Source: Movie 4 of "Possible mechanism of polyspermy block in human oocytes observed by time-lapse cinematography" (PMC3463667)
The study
The authors film donated human oocytes during in vitro fertilization, using a culture chamber built on an inverted microscope, and study how sperm behave around and inside the zona pellucida, the coat surrounding the oocyte.

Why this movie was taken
It is one of the few recordings in which two sperm could be followed within the zona pellucida in the same field. One untreated oocyte is shown in a single panel, in Nomarski differential interference contrast, with no fluorescent marker. Cumulus cells were gently removed 1 h after insemination, before filming. The authors added the circles and labels: blue for the "leading sperm", red for the "following sperm". Images were taken every 10 s for the first 2 h. The printed clock appears to read days:hours:minutes:seconds and runs from about 15 min to 1 h 9 min; its zero point is not stated. No scale bar. It is probably the paper's oocyte 3, but the caption does not say so.

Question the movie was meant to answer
How does each of the two marked sperm move over time relative to the zona pellucida and the oocyte membrane, and is the behaviour of one related to that of the other?

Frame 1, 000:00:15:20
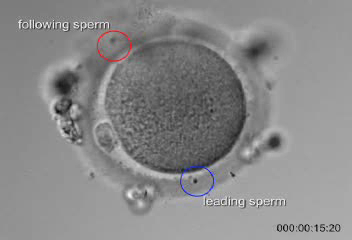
A mature human oocyte is meeting sperm, and its coat, the zona pellucida, is the barrier between them. The first polar body sits in the perivitelline space and no pronucleus is visible in the granular cytoplasm, which fits an egg arrested at metaphase II and not yet visibly activated. A few rounded cells, probably remaining cumulus or corona cells, still cling to the zona.

From other work, a sperm binds the zona's glycoprotein matrix, undergoes acrosomal exocytosis and bores through with a strongly beating flagellum, probably helped by enzymes. It then crosses the perivitelline space and fuses with the oolemma through IZUMO1 and JUNO. Fusion triggers calcium oscillations, cortical granule release and completion of meiosis. Granule contents modify the zona, and the membrane also becomes less receptive; together these blocks limit polyspermy.

Two sperm are now at different depths in well-separated sectors of the zona. The leading sperm's compact head lies in the inner zona, close to the perivitelline space, whereas the follower's fainter head lies farther from the oolemma. Neither has visibly reached the membrane. The test is whether the follower's progress changes once the leader arrives; a single frame cannot show whether either is advancing.

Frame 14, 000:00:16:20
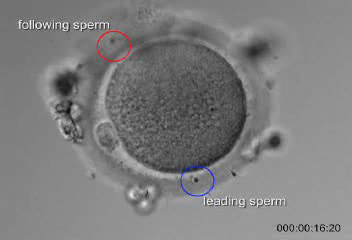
Neither sperm makes measurable headway through the zona in this minute. The leader's head stays in the inner zona, still separated from the oolemma, and the follower's stays farther out. Their small displacements are no larger than the slight shift of the whole egg and its focus. If the oocyte has a typical human diameter of about 110 µm, any real advance is at most about a micrometre.

Free human sperm swim tens of micrometres per second, so the dense glycoprotein matrix is probably holding both heads, with progress depending on repeated flagellar thrusts and local loosening of the coat. Ten-second sampling cannot resolve those beats, so a stationary head does not mean an immotile sperm.

The oocyte shows no visible response: its outline, the perivitelline space and the first polar body are unchanged. This minute gives a baseline before any visible contact between the leader and the membrane; it cannot yet link the two sperm.

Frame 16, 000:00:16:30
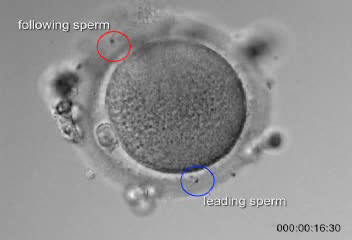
Neither sperm advances measurably in these ten seconds. The leader's head is still in the inner zona, short of the oolemma, and the follower's is still farther out, so the coat continues to hold both.

The oocyte's granular cytoplasm looks different throughout, and a dark inclusion near its centre is no longer visible. Because the zona-bound cells and the polar body also change in sharpness at the same time, a shift of focal plane explains this better than cytoplasmic reorganization or activation. The leader's head becomes smaller and fainter while the follower's becomes slightly clearer, so the two probably lie at different heights in the zona. The earlier contrast between a compact leader and a fainter follower therefore probably reflected focus, not a difference in the sperm themselves.

The oocyte's outline and perivitelline space stay the same, giving no sign of fusion or of a response that could link the two sperm.

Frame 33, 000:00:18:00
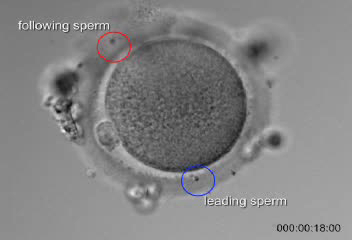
The zona still holds both sperm, with no clear advance over these ninety seconds. The leader's head ends slightly nearer the oocyte, but a neighbouring speck in the zona shifts the same way by a similar amount, so most of this is probably movement of the whole egg rather than penetration. Any true progress is at most about a micrometre. The follower keeps its place farther out, so there is still no response of one sperm to the other to interpret.

The clearest change is outside the zona. Beside the polar-body side, a small rounded projection appears on the clinging cells at about 17:20 and persists, while the cell next to it becomes darker and more irregular. This is probably blebbing of a stressed cumulus or corona cell after removal of its neighbours, though sperm pushing on the cluster or drifting material could look similar.

The oocyte keeps its outline and perivitelline space, giving no sign of activation; its altered granularity and softer polar body fit continued focal drift.

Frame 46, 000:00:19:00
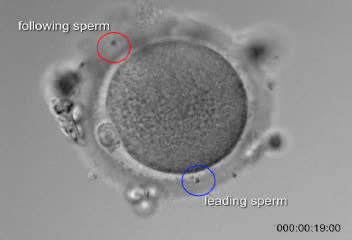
The zona still grips both sperm, and any advance toward the oolemma is at the edge of what can be resolved. The leader's head, the unmarked speck beside it and the oocyte's edge all move together by about a micrometre, so the egg is shifting and the leader is not penetrating. The follower's head ends slightly closer to the oocyte, by roughly 0.6 µm after allowing for the egg's shift. That is too little for one minute to prove progress, but it would fit the start of slow penetration. Their behaviour cannot yet be linked.

The small projection on the clinging cells beside the polar-body side disappears between 18:10 and 18:30, so it lasted only about a minute. In other cells, blebs swell as membrane detaches from the actin cortex and retract on this timescale as the cortex reassembles, which fits a bleb here. Detachment of a loose fragment, or the simultaneous refocusing that sharpens the polar body and alters the cytoplasmic granularity, could also explain the loss.

The oocyte's outline and perivitelline space remain unchanged, with no visible sign of activation.

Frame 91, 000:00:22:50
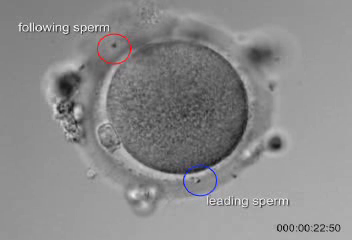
The following sperm is now penetrating the zona. Over nearly four minutes its head gains about 1.4 µm toward the oocyte after allowing for the egg's own shift, at a fairly even 0.4 µm per minute, while structures fixed to the zona keep their distance from the oocyte to within a few tenths of a micrometre. This slow, steady gain fits flagellar thrusts gradually being turned into movement through the glycoprotein matrix, as the head cuts or loosens the coat in front of it.

The leader gains almost nothing and stays beside the same unmarked speck, with the oolemma still 7–8 µm ahead. The follower therefore advances while the leader is almost stationary, so its movement cannot be a response to the leader's arrival or fusion. It also shows that this zona is still penetrable at the follower's site.

The first polar body becomes crisper and more angular, while the clinging cells and cytoplasmic granules change texture too. Focal drift probably explains most of this, although slight polar-body reshaping remains possible. The perivitelline space and oocyte outline show no clear sign of activation.

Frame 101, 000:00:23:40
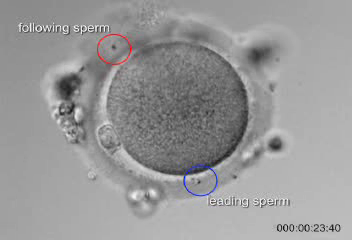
The follower's slow penetration is compatible with its earlier pace, though fifty seconds are too short to show it clearly. Its head ends about a micrometre closer to the oocyte's original position, but the oocyte's edge and the specks and cells attached to the zona shift the same way. Only about 0.3 µm remains as its own gain, which is what roughly 0.4 µm per minute would produce and is also close to the measuring error. Slow steady boring and small steps with pauses cannot be told apart here.

The leader is still held in the inner zona beside the same unmarked speck, short of the oolemma, so there is still no contact that could influence the follower.

The first polar body looks softer and rounder again as the clinging cells and cytoplasmic granules change texture, which makes focal drift a better explanation than reshaping for its earlier angular look. The oocyte shows no visible sign of activation.

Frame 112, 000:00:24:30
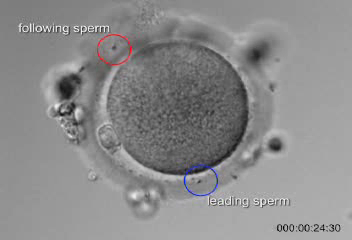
The follower probably keeps edging through the zona while the leader stays put. The follower gains about 0.3 µm in these fifty seconds after allowing for the egg's shift, again matching its earlier pace of roughly 0.4 µm per minute, although a single step this small is at the limit of measurement. The leader stays beside its unmarked speck in the inner zona. With no visible membrane contact, nothing yet links one to the other.

The most conspicuous change is again in the clinging cell cluster beside the polar-body side. A smooth, rounded projection several micrometres across bulges from its outer edge, only hinted at by 24:20 and distinct by 24:30, while the granular cell below it changes outline. A similar projection came and went earlier, so its return favours repeated blebbing over the one-time loss of a fragment. In other cells, cortical actomyosin tension drives cytosol into detached membrane within seconds. These are probably stressed or dying cumulus or corona cells, though sperm pushing on them or a focus change could contribute.

The oocyte's outline, perivitelline space and polar body give no sign of activation.

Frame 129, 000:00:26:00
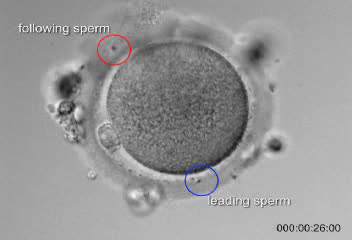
The follower continues to penetrate the zona, gaining about half a micrometre over these ninety seconds after allowing for the egg's shift. Taken with the preceding minutes, this is part of a steady inward run and not a pause: it has now moved more than 3 µm deeper since filming began, while zona-bound landmarks have kept their place. The leader's head, its neighbouring speck and the nearby oocyte edge shift together by well under a micrometre, so the leader keeps its place in the inner zona, about 7 µm short of the oolemma. The follower is thus advancing independently of any contact between leader and oocyte.

In the clinging cluster beside the polar-body side, the rounded projection is largely gone within about twenty to thirty seconds, and a smaller, more irregular one is present there by 26:00. This repeated loss and return fits dynamic blebbing of a stressed cumulus or corona cell, although focus changes or sperm pushing on the cluster remain possible.

The oocyte's outline, perivitelline space and polar body stay the same; its changing granularity comes and goes as focus would make it, giving no sign of activation.

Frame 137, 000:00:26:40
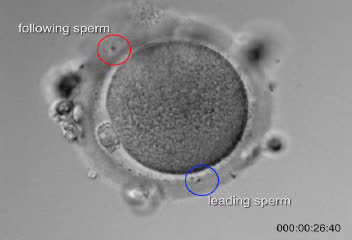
Both sperm remain in the zona at clearly different depths, and neither moves by more than a few tenths of a micrometre relative to the oocyte in these forty seconds. The follower's possible gain, at most about 0.3 µm, fits its slow inward run. The leader's head shifts with the nearby oocyte edge and remains in the inner zona, about 7 µm short of the oolemma and perhaps very slightly nearer it than before. Without visible membrane contact by the leader there is still no basis for linking them.

In the clinging cluster beside the polar-body side, the small irregular projection persists to 26:30 but is no longer distinct at 26:40, while the granular cell below it looks more compact and contrasted. Another rapid loss is compatible with bleb retraction in a stressed cumulus or corona cell, but refocusing could contribute, since other zona-bound cells change texture too.

The oocyte's outline, perivitelline space and polar body remain steady, with no visible activation.

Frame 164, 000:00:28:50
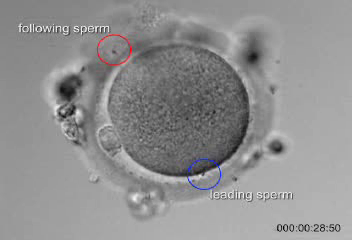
The leading sperm has broken free of the zona and reached the oocyte surface. It first creeps inward, closing from about 7 µm to 5–6 µm of the oolemma between 26:40 and 28:10, still beside the unmarked speck. By 28:20 its head lies at the oocyte's edge, where it remains at 28:50. It therefore covers about 5 µm in at most ten seconds, far faster than anything before. The creep followed by the jump suggests that the head worked through the last of the glycoprotein matrix and the flagellum then drove it across the low-resistance perivitelline space.

The head now appears to touch the oolemma, where IZUMO1–JUNO adhesion could begin, but contact in this projection is not proof of binding or fusion. The oocyte's outline shows no activation response; its changing granularity still fits focal drift.

The follower moves 2–3 µm in the field, but most of that is the whole egg shifting. Its own gain is only about 0.4 µm in these two minutes, roughly half its earlier pace, after a total of more than 4 µm since filming began. The test of whether it responds to the leader's arrival starts here.

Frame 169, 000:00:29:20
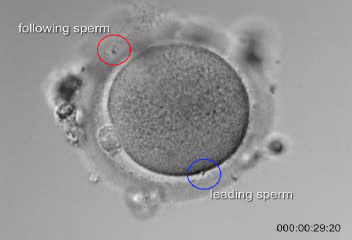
The leading sperm stays at the oocyte surface: its head holds the same point on the oolemma from 28:50 to 29:20, moving no more than about half a micrometre. It has now kept this place for about a minute after the rapid crossing, which fits early adhesion, perhaps through IZUMO1–JUNO. It could also be held there mechanically: in mice, a sperm entering the perivitelline space can stay several minutes with its head tip against the oolemma and its flagellum still in the zona before adhesion becomes strong (PMC12894720). Fusion cannot be seen here.

The follower keeps its depth in the zona through these thirty seconds. At its earlier pace it would have gained only about 0.2 µm, below what can be measured, so this interval alone cannot show whether it has stopped.

The oocyte's outline, perivitelline space and polar body remain steady. Its cytoplasmic granules soften together with the zona-bound cells, which fits refocusing better than activation.

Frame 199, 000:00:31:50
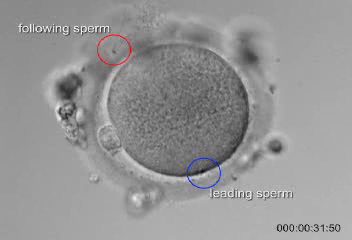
The following sperm has stopped penetrating. For about 11 minutes before the leader reached the oolemma it gained roughly 0.4 µm per minute on average, but from 28:20 to 31:50 it gains no more than a few tenths of a micrometre, where its earlier pace would have added about 1.4 µm. It stops 12–13 µm from the oolemma and well away from the leader's site. The timing fits an inhibitory change spreading through the zona after the leader's contact, although the follower had begun to slow in the last minute or two before that, so local resistance or tiring could also explain it.

The leading sperm stays attached and settles more closely against the oocyte. Its head projects outward from the oolemma at 29:20, but from about 30:30 it lies flatter, and by 31:50 it is a short dark streak nearly flush with the membrane, its position shifting by no more than about 2 µm. In mice, a sperm head likewise turns from perpendicular to parallel as it begins to adhere (PMC12894720). A focus change could look similar, and neither fusion nor entry is visible.

The oocyte keeps its outline and perivitelline space, without clear activation.

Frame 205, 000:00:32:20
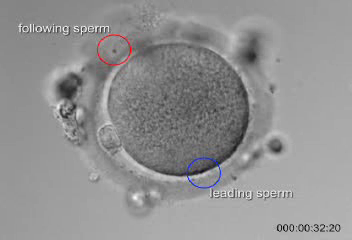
The leading sperm remains at the same site on the oocyte surface, but its head is becoming harder to tell apart from the oolemma. It is still a distinct dark spot at 32:00 and by 32:20 only a faint thickening of the oocyte's dark edge. This fits a head lying ever flatter against the membrane, and possibly the start of its uptake into the cortex after fusion. Refocusing is an equally good explanation, because the cytoplasmic granules and a zona-bound cell change texture at the same moment. Whether the head becomes distinct again will help separate the two.

The follower's head still holds its depth in the zona, four minutes after the leader reached the surface. Its earlier pace would have carried it well over a micrometre deeper in that time, so the arrest that followed the leader's arrival is holding. What imposes it cannot be seen.

The oocyte's outline, perivitelline space and polar body do not change, giving no visible sign of activation.

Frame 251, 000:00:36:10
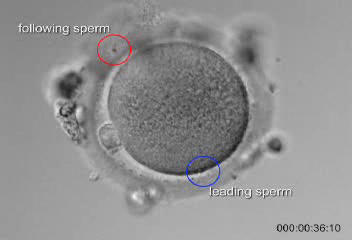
The leading sperm has probably stayed at its site on the oocyte surface, lying in line with the membrane. Over nearly four minutes no separate head stands out from the oolemma; only the oocyte's dark edge, slightly uneven, marks the place. A flattened, adherent head, one just out of focus, or early uptake into the cortex after fusion would all look like this, so sperm entry cannot be inferred.

The zona still holds the follower at the same depth, its head shifting by less than a micrometre along with the egg. It is now nearly eight minutes since the leader arrived, long enough for about 3 µm of progress at the follower's earlier pace, yet it has gained a few tenths of a micrometre at most. The stop began sooner than fusion would usually be expected: in mice, a sperm takes about 16 minutes on average from entering the perivitelline space to fusing (PMC12894720). Human timing may differ, so this may reflect unusually prompt fusion, a signal from contact alone, or a sperm that stopped for its own reasons.

The oocyte's outline and perivitelline space do not change, and no second polar body appears.

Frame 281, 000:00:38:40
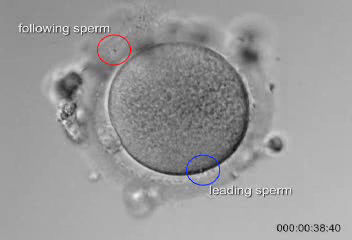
The leading sperm is still at its site on the oocyte surface, and its head can be made out again. Between 36:30 and 36:50 the polar body softens and the oolemma sharpens in a single step, so the focal plane has moved. At that moment a small dark spot with a bright point appears at the leader's site, and it stays there through 38:40 with no resolvable sliding. Refocusing therefore explains the head's earlier disappearance well, and nothing requires uptake into the cortex. About ten minutes at one place favours firm adhesion, probably with the head lying against the membrane, but it neither shows nor excludes fusion.

The zona holds the follower at the same depth. Its head looks smaller and fainter with the new focus, and the apparent shift of under a micrometre comes in the same step. The advance it made before the leader's arrival has not resumed, which fits a lasting change in the zona or in the sperm itself.

The polar body's blurred outline and the apparently narrower perivitelline space also arise with the refocusing, so neither indicates activation.

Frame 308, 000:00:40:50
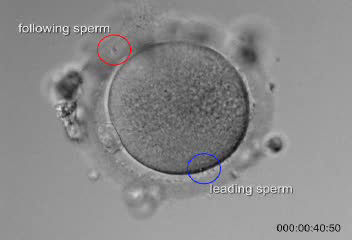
The leading sperm remains held at one site on the oocyte surface, now more than twelve minutes after it arrived. Its small dark spot moves about a micrometre with the nearby oocyte edge, so it has not resolvably slid along the membrane. The bright point beside it weakens by 40:50. Given the earlier focus-dependent disappearance, a slight tilt of the head or refocusing is a safer reading than uptake into the cortex. Adhesion remains the best explanation, with fusion unproven.

The zona also holds the follower at its established depth. Its head looks a little larger and darker at the end but gains no measurable ground, although its pace before the leader arrived would by now have carried it about 5 µm deeper. If the leader has fused, zinc release and cortical granule contents could be adding to a block: zinc sparks start within minutes of sperm penetration and dense zona resists sperm (PMC7155028). That could sustain the arrest, but this movie does not report it.

The oocyte keeps its smooth outline and shows no second polar body or pronucleus. Neither would necessarily be expected this early, so their absence does not rule out fertilization.

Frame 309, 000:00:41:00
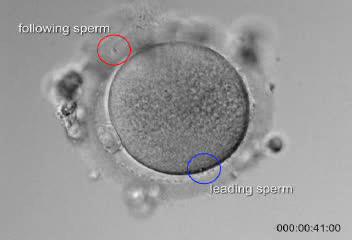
Neither sperm changes position in these ten seconds. The leading sperm keeps its site on the oolemma, and the bright point beside its head, which had weakened by 40:50, is clear again. Such a quick return argues against the head being drawn into the cortex and fits a small tilt or refocusing of a head still lying at the surface. Adhesion remains the best reading, with fusion neither shown nor excluded.

The zona still holds the follower at the same depth. Its head looks slightly smaller and fainter, undoing the small gain in contrast noted at 40:50, so that gain was probably focus too.

The oocyte's granules become more contrasted as the clinging cells beside the polar-body side also change texture, which again points to focus and not to cytoplasmic activation. The oocyte's outline and perivitelline space stay the same, so this interval adds nothing to link the two sperm.

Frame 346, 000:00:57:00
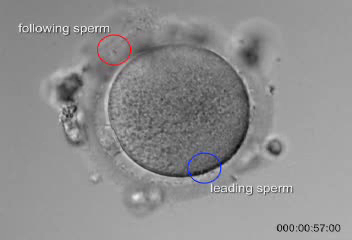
The leading sperm is losing its separate identity at the oocyte surface. The small bright point marking its head is clear at 41:00, comes and goes afterwards and can still be traced to 55:00; by 57:00 only a slightly uneven stretch of oolemma remains. Almost half an hour after arrival, this fits fusion and gradual uptake of the head into the cortex. Refocusing hid the head once before, however, and the polar body also becomes fainter here, so entry remains unproven.

The zona still holds the follower. Its head shifts about 1–2 µm, along with the oocyte and zona-bound cells, so it gains no resolvable depth. Its pace before the leader's arrival would have brought it close to the oolemma by now, so the arrest is lasting, and zona modification after fusion could be contributing.

Between 45:00 and 57:00 the oocyte's coarse granules become more evident toward its lower, polar-body side, leaving a broader smooth region opposite. Activation-related cytoplasmic movement is possible, though egg rotation or focus change could produce the same pattern. No second polar body or pronucleus can be identified.

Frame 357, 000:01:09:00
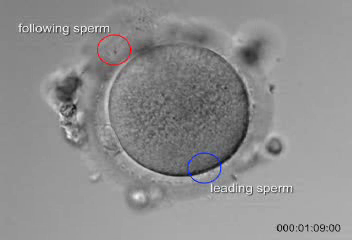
The leading sperm's head can no longer be told apart from the oocyte surface. The slightly uneven oolemma at its site persists past 1:01, then looks smoother by 1:09, about forty minutes after arrival. This fits fusion and uptake into the cortex, but focus could again hide a bound head, so entry remains unproven.

The oocyte's granules, which had reached toward the polar-body side, now concentrate centrally, leaving a broader smooth rim there, most evident from about 1:07. This weakens my earlier suggestion of a lasting shift toward that side. Post-fusion calcium signalling and cytoskeletal remodelling could move organelles inward, although egg rotation or focus could contribute. No second polar body or pronucleus is identifiable.

The zona still holds the follower at the depth it had when the leader arrived. It advanced more than 4 µm in the minutes before that, and at the same pace would by now have reached the oocyte, so the stop is real and lasting. Its timing is what a block triggered by the leader would predict, but with one pair of sperm and slight slowing beforehand, this movie does not prove that one sperm stopped the other. The clinging cells keep changing shape, consistent with deterioration.

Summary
A mature human oocyte, still showing only its first polar body, meets two sperm held at different depths in its zona. The leading sperm sits about 8 µm from the oolemma and makes little progress until about 26:00, then creeps inward by 1–2 µm to 28:10. By 28:20 it has jumped the remaining 5 µm or so to the oocyte surface, where it holds one site; its head turns flat against the membrane by about 30:30. The head disappears by 36:10, returns with refocusing by 36:50, and fades again after 55:00. This fits adhesion followed by fusion and uptake, but neither is proven.

The following sperm starts about 17 µm from the oolemma. It penetrates steadily from about 17:30, at roughly 0.4 µm per minute, and gains more than 4 µm by 28:20 relative to the oocyte and zona-bound landmarks. It then stops, with no gain beyond measuring error by 1:09:00. No second polar body or pronucleus is identifiable.

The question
Answered for movement, only partly for cause. From 17:30 to 28:10 the follower advances while the leader is still in the zona; at 28:20 the leader reaches the oolemma and stays there; from then to 1:09:00 the follower goes no deeper, though its earlier pace would have brought it to the oocyte. The arrest falls within about a minute of the leader's arrival, far from the leader's site, as a block triggered by the leader and spreading through the zona would predict. The link is a correlation in one oocyte: the follower slows slightly in the last minute or two before the arrival, and local zona resistance or exhaustion could contribute.

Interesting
The follower stops sooner than a fusion-triggered block would usually be expected. In mice, fusion comes about 16 minutes after the head enters the perivitelline space (PMC12894720), and zinc release begins minutes after a sperm gets through the zona (PMC7155028). Either fusion was prompt here, contact alone sends a signal, or the coincidence is chance. I am confident of the stop, not of its cause. Filming calcium and zinc together with both sperm, in oocytes where adhesion is allowed but fusion blocked, would separate these.

The leader escapes abruptly after a long near-stall and a short creep. The inner zona may hold a sperm until its head clears the matrix, after which the perivitelline space offers little resistance. I am confident of the jump, but less so of the mechanism. High-speed imaging of head and tail, with local measurements of zona stiffness, would test it.

The oocyte's granules look more central by 1:09:00, with a smoother rim toward the polar body. This could be cytoskeletal reorganization after activation. My confidence is low, because rotation or focus could produce it. Volumetric imaging with calcium, organelle and actin reporters, compared with uninseminated oocytes, would separate these.

Cells clinging to the zona repeatedly form and lose projections from about 17:20, probably blebs of stressed cumulus or corona cells, though sperm could be pushing them. Membrane and viability dyes, with a control without sperm, would test it.

